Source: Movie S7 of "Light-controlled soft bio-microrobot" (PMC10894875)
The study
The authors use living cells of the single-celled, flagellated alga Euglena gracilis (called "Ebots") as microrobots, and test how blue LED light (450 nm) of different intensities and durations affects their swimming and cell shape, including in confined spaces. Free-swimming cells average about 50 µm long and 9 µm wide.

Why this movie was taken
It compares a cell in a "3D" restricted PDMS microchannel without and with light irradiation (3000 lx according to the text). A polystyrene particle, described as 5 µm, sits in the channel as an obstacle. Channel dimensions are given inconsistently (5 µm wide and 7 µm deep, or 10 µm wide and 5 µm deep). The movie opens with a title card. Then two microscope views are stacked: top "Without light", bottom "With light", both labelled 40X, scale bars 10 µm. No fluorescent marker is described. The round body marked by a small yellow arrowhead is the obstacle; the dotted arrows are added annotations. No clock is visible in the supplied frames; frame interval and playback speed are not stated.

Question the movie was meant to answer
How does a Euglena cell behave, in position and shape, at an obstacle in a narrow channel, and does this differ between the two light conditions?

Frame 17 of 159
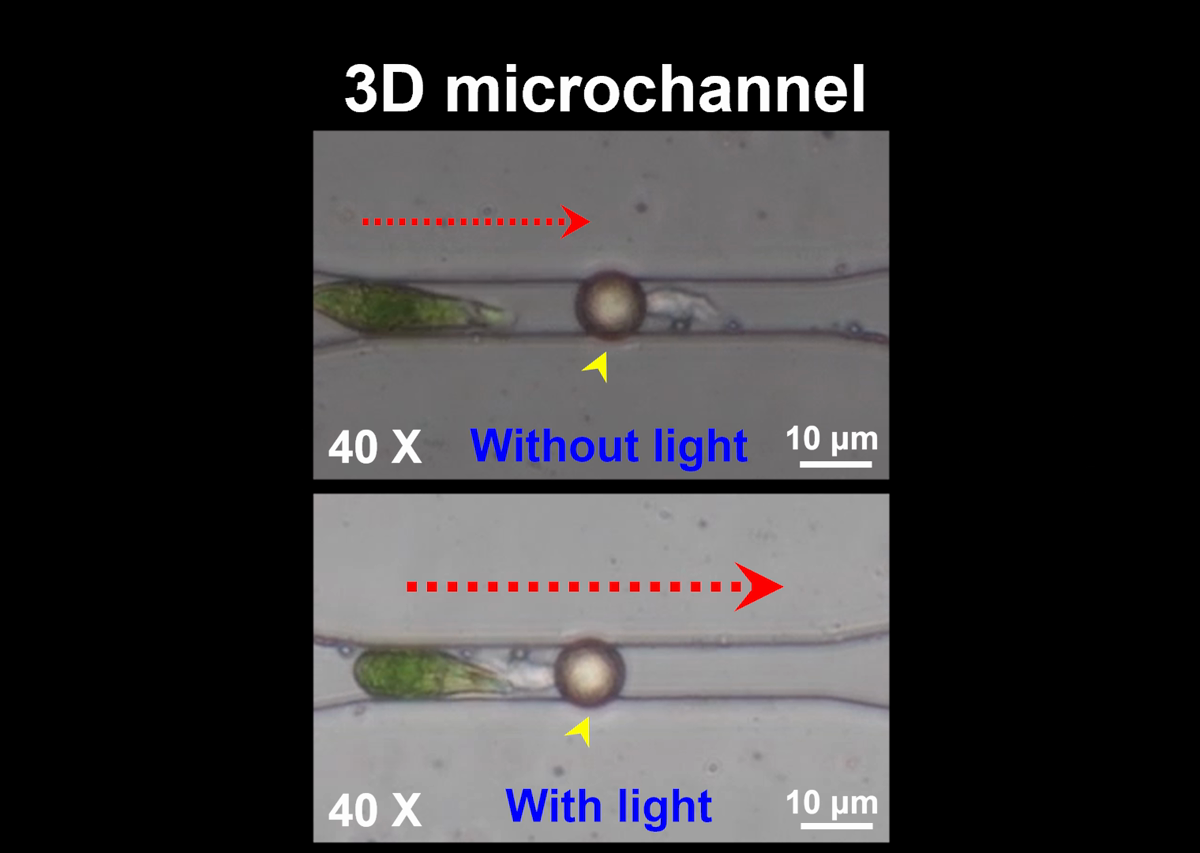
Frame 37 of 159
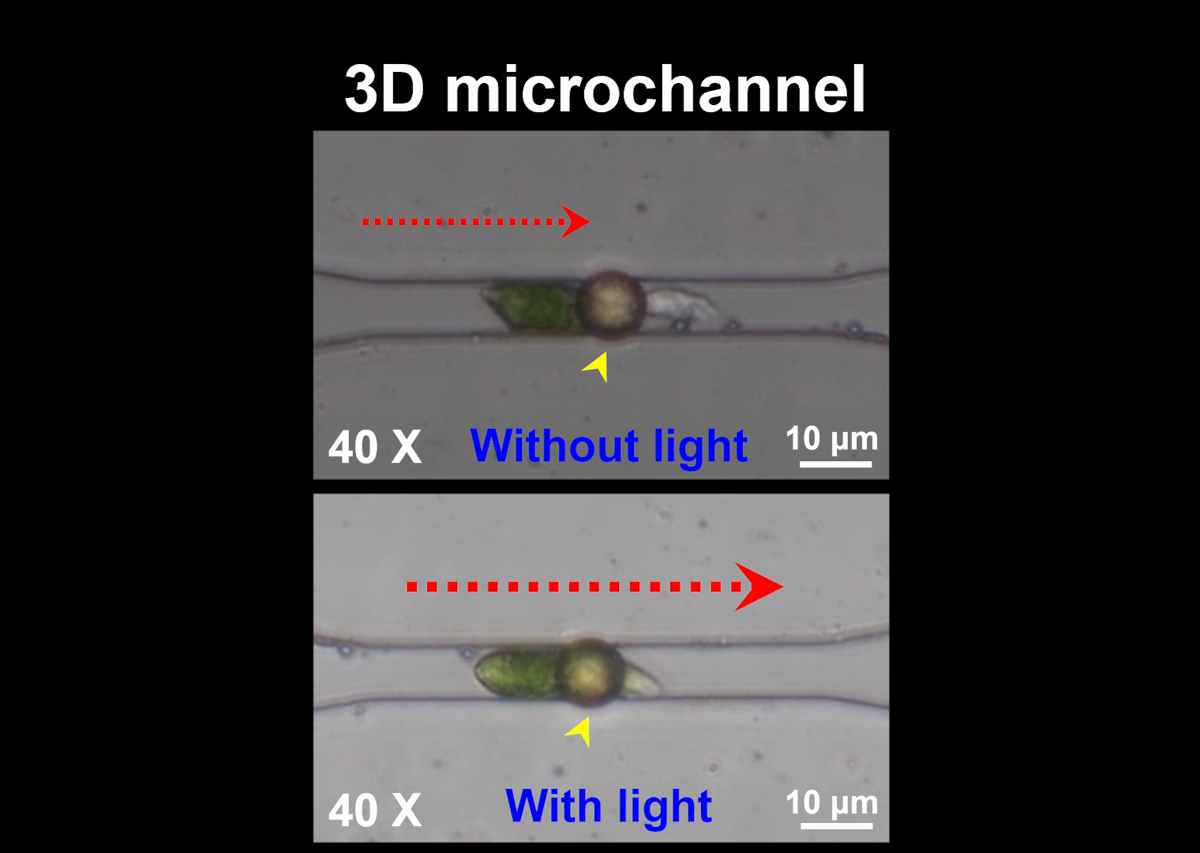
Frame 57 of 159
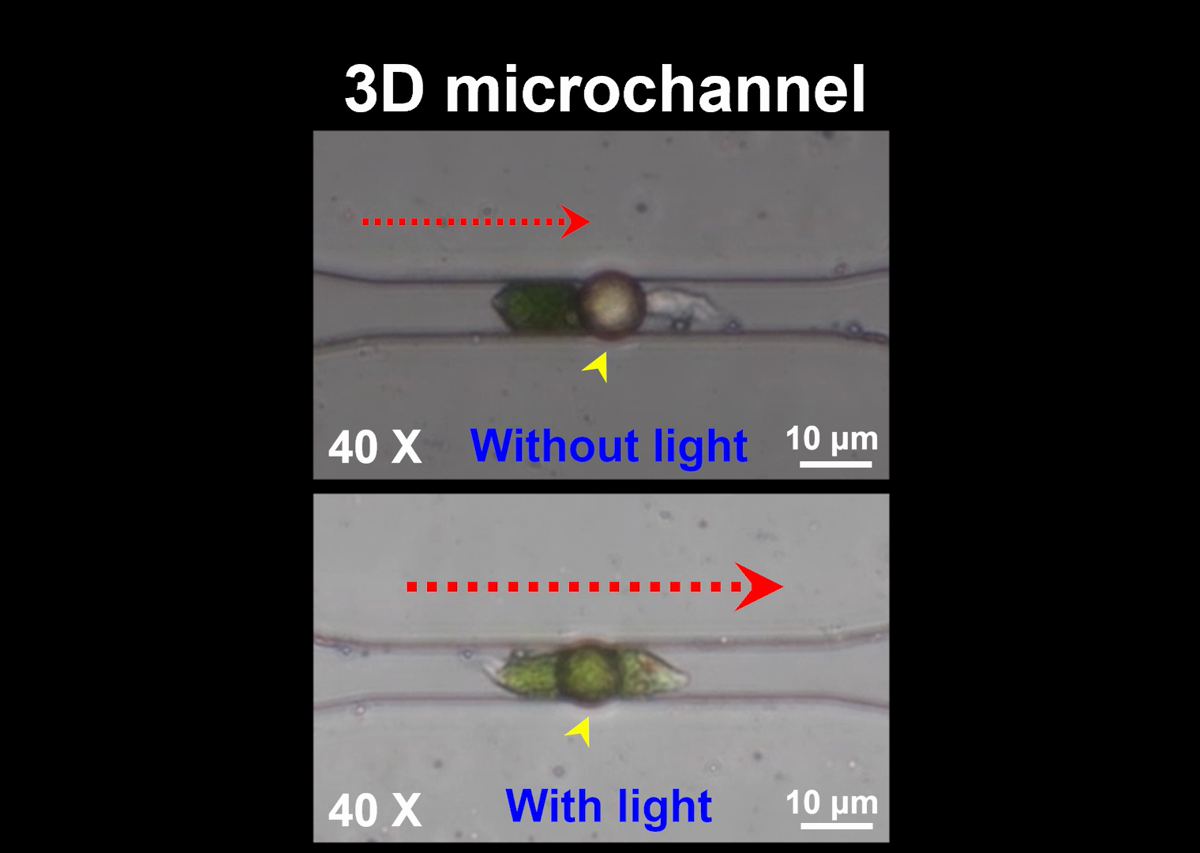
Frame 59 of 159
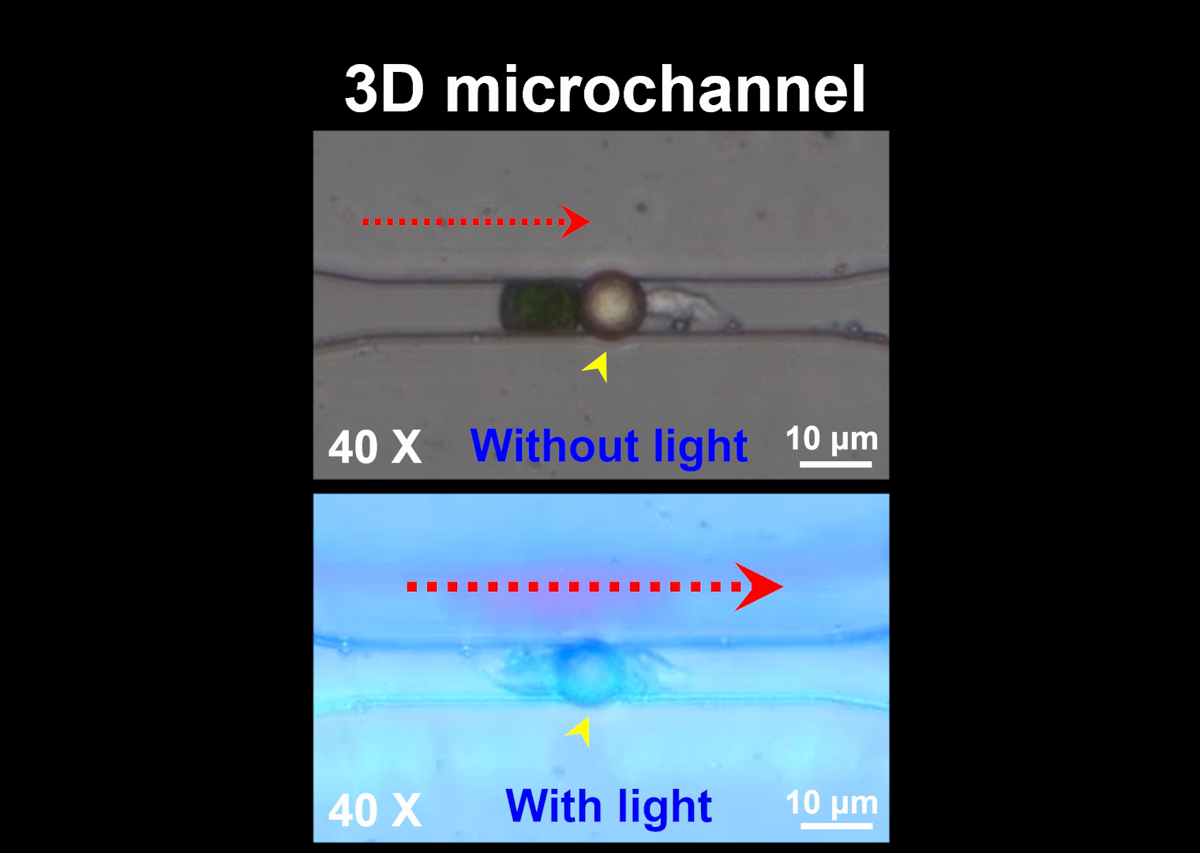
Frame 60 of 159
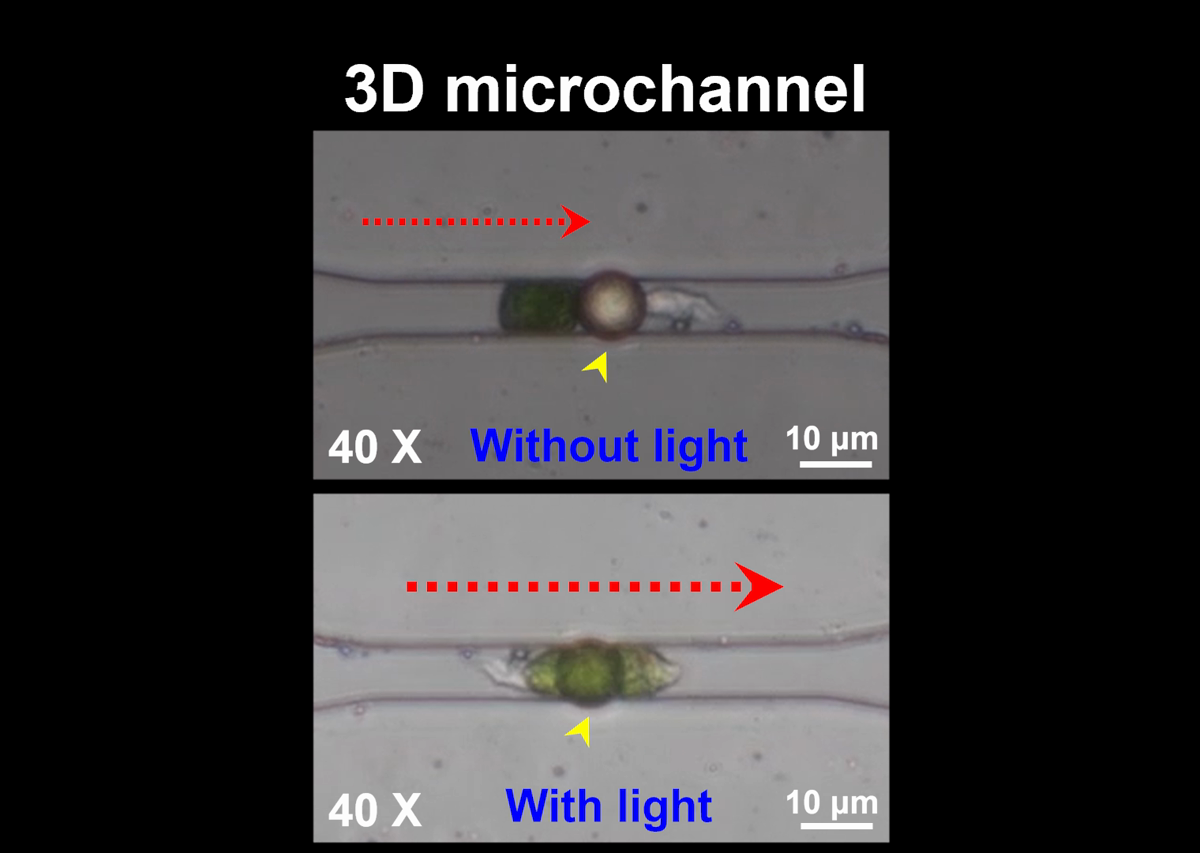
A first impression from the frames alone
The two conditions may be the same blocked channel, displayed rotated by half a turn and approached from opposite ends. Seen: in the unlit view a colourless strand runs from the particle toward the far side and slants to one wall, with small bubbles at that wall. In the 'with light' view a strand of similar length runs the opposite way and slants to the opposite wall, also with bubbles. The particle's distance from the flared mouth used by the unlit cell nearly equals its distance from the flared exit used by the irradiated cell. All of this fits a 180 degree rotation. Inference: if so, the gap is probably well matched, which weakens the earlier worry about unmatched gaps, but the direction is reversed. The irradiated cell slides past the strand first and then has an open exit. The unlit cell meets the strand only where its tip emerges, which could explain why its tip reached the far side and withdrew. Direction would then be confounded with light.

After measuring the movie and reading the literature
Lit and unlit cells entered opposite channel ends
In this one movie the two views show the same blocked channel, turned by half a turn relative to each other, so the single unlit Euglena that failed and the single lit one that passed met the same bead from opposite sides, and light cannot be separated from direction of approach.

What cannot be decided comes first: this movie has one cell per condition, so whether light, direction or chance made the lit Euglena pass and the unlit one fail is untestable here.

What is seen is a matter of controls. The first reader suspected that the two views are one channel, half a turn apart. They are. Rotating the lit view by 180° aligns the channel interior at a correlation of 0.91, or 0.85 without the bead; on the latter test unrotated and mirrored versions give 0.11-0.34. Eight of ten local patches, among them bead, strand, bubbles and a wall defect, match at 0.89-0.97 within a pixel; one faint speck is weaker and one patch fails. A blind search with specks outside the channel finds the predicted place within a pixel. The overlay shows it directly. Replicate channels would not share such random debris.

So the obstacle and in-plane gap were matched, which is reassuring. But the unlit cell came from the end by which the lit cell left: light and direction changed together. The two other channel movies opened, S6 and S8, also reuse one channel, but unrotated and with matched direction.

How the half-turn arose is inferred. Colour fringes reverse, even at the round bead, and S6 and S8 share the lit sign, which favours software rotation of the unlit clip. The illumination gradient does not reverse, so a turned stage remains possible. The confound is the same either way.

Did the strand stop the unlit cell? Its tip just reached the strand side in frames 25-28 and withdrew. In both later side excursions (frames 92-100, 114-116) the tip instead went beyond the drawn channel edge, after which the cell turned round. A loose seal beside a bead wider than the channel would explain this, but depth was not imaged. The strand is a weak account of the final failure.

Did light push the lit cell? Its rear sped up clearly after two of five recorded blue pulses, modestly after two and not after one; only the first exceeds the 95th percentile of arbitrary times. It also entered fast without a recorded pulse, and its front was past the bead before the first.

The paper's text, Methods, captions and Fig. 3h do not mention the reversal; the Fig. S11 image could not be opened. This is a confirmed weakness of one comparison, not new biology.

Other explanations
1. Two look-alike replicate channels: excluded (<1%); random bubbles, strand, wall defect and outside specks match.
2. Mirror image: rejected (<1%); 0.11-0.22 against 0.85.
3. Chip physically turned on the stage: about 25%; the confound would be the same. For: gradient not reversed. Against: fringe reversal.
4. Strand or direction contributed to the failure: about 15-20%. For: the unlit tip just reached the strand side in frames 25-28, then withdrew. Against: in 2 of 2 later side excursions (frames 92-100 and 114-116) the tip went beyond the drawn channel edge before reaching the strand, and the cell then turned round. In S8, 1 of 1 unlit cells also turned back with direction matched, though in a different channel.
5. Light as main cause: about 35%, not separable. For: the lit cell's rear sped up after 2 of 5 recorded blue pulses by about 10 and 8 px/frame. Against: pulses 4 and 5 gave only 3-4 px/frame and pulse 3 none; only the first exceeds the 95th percentile (8.9) of arbitrary times; the cell entered at 14 px/frame with no recorded blue frame; its front was past the bead before the first pulse. Unrecorded pulses cannot be excluded.
6. Cell-to-cell variation: cannot be excluded at n=1 each.

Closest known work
Nearest opened: PMC10894875, the source. Same data and same pass/fail contrast; what is left as new is that the two clips are one channel seen half a turn apart and approached from opposite ends.
PMC11074283 (opened, passages): commentary repeating the obstacle demonstration; no remark on direction in the passages read.
PMC5325543 (search abstract only): photophobic motions of Euglena to blue light; no obstacle.
PMC9683786 (search abstract only): algal motility in microfluidic confinement; not Euglena.
Earlier work on Euglena crawling under confinement is a lead from memory; the search did not return it.

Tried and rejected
Identity and mirror registrations failed. Background colour offsets were near zero and the illumination gradient did not reverse, so neither supports software rotation. My first reading, that the speed-up after frame 59 shows a light effect, was weakened by testing all 5 pulses. About a quarter of unlit frames are near-duplicates and no lit frames are, so the panels do not share a time base and speeds were not compared across them. The green threshold misses the colourless tip, so tip statements rest on viewed frames.

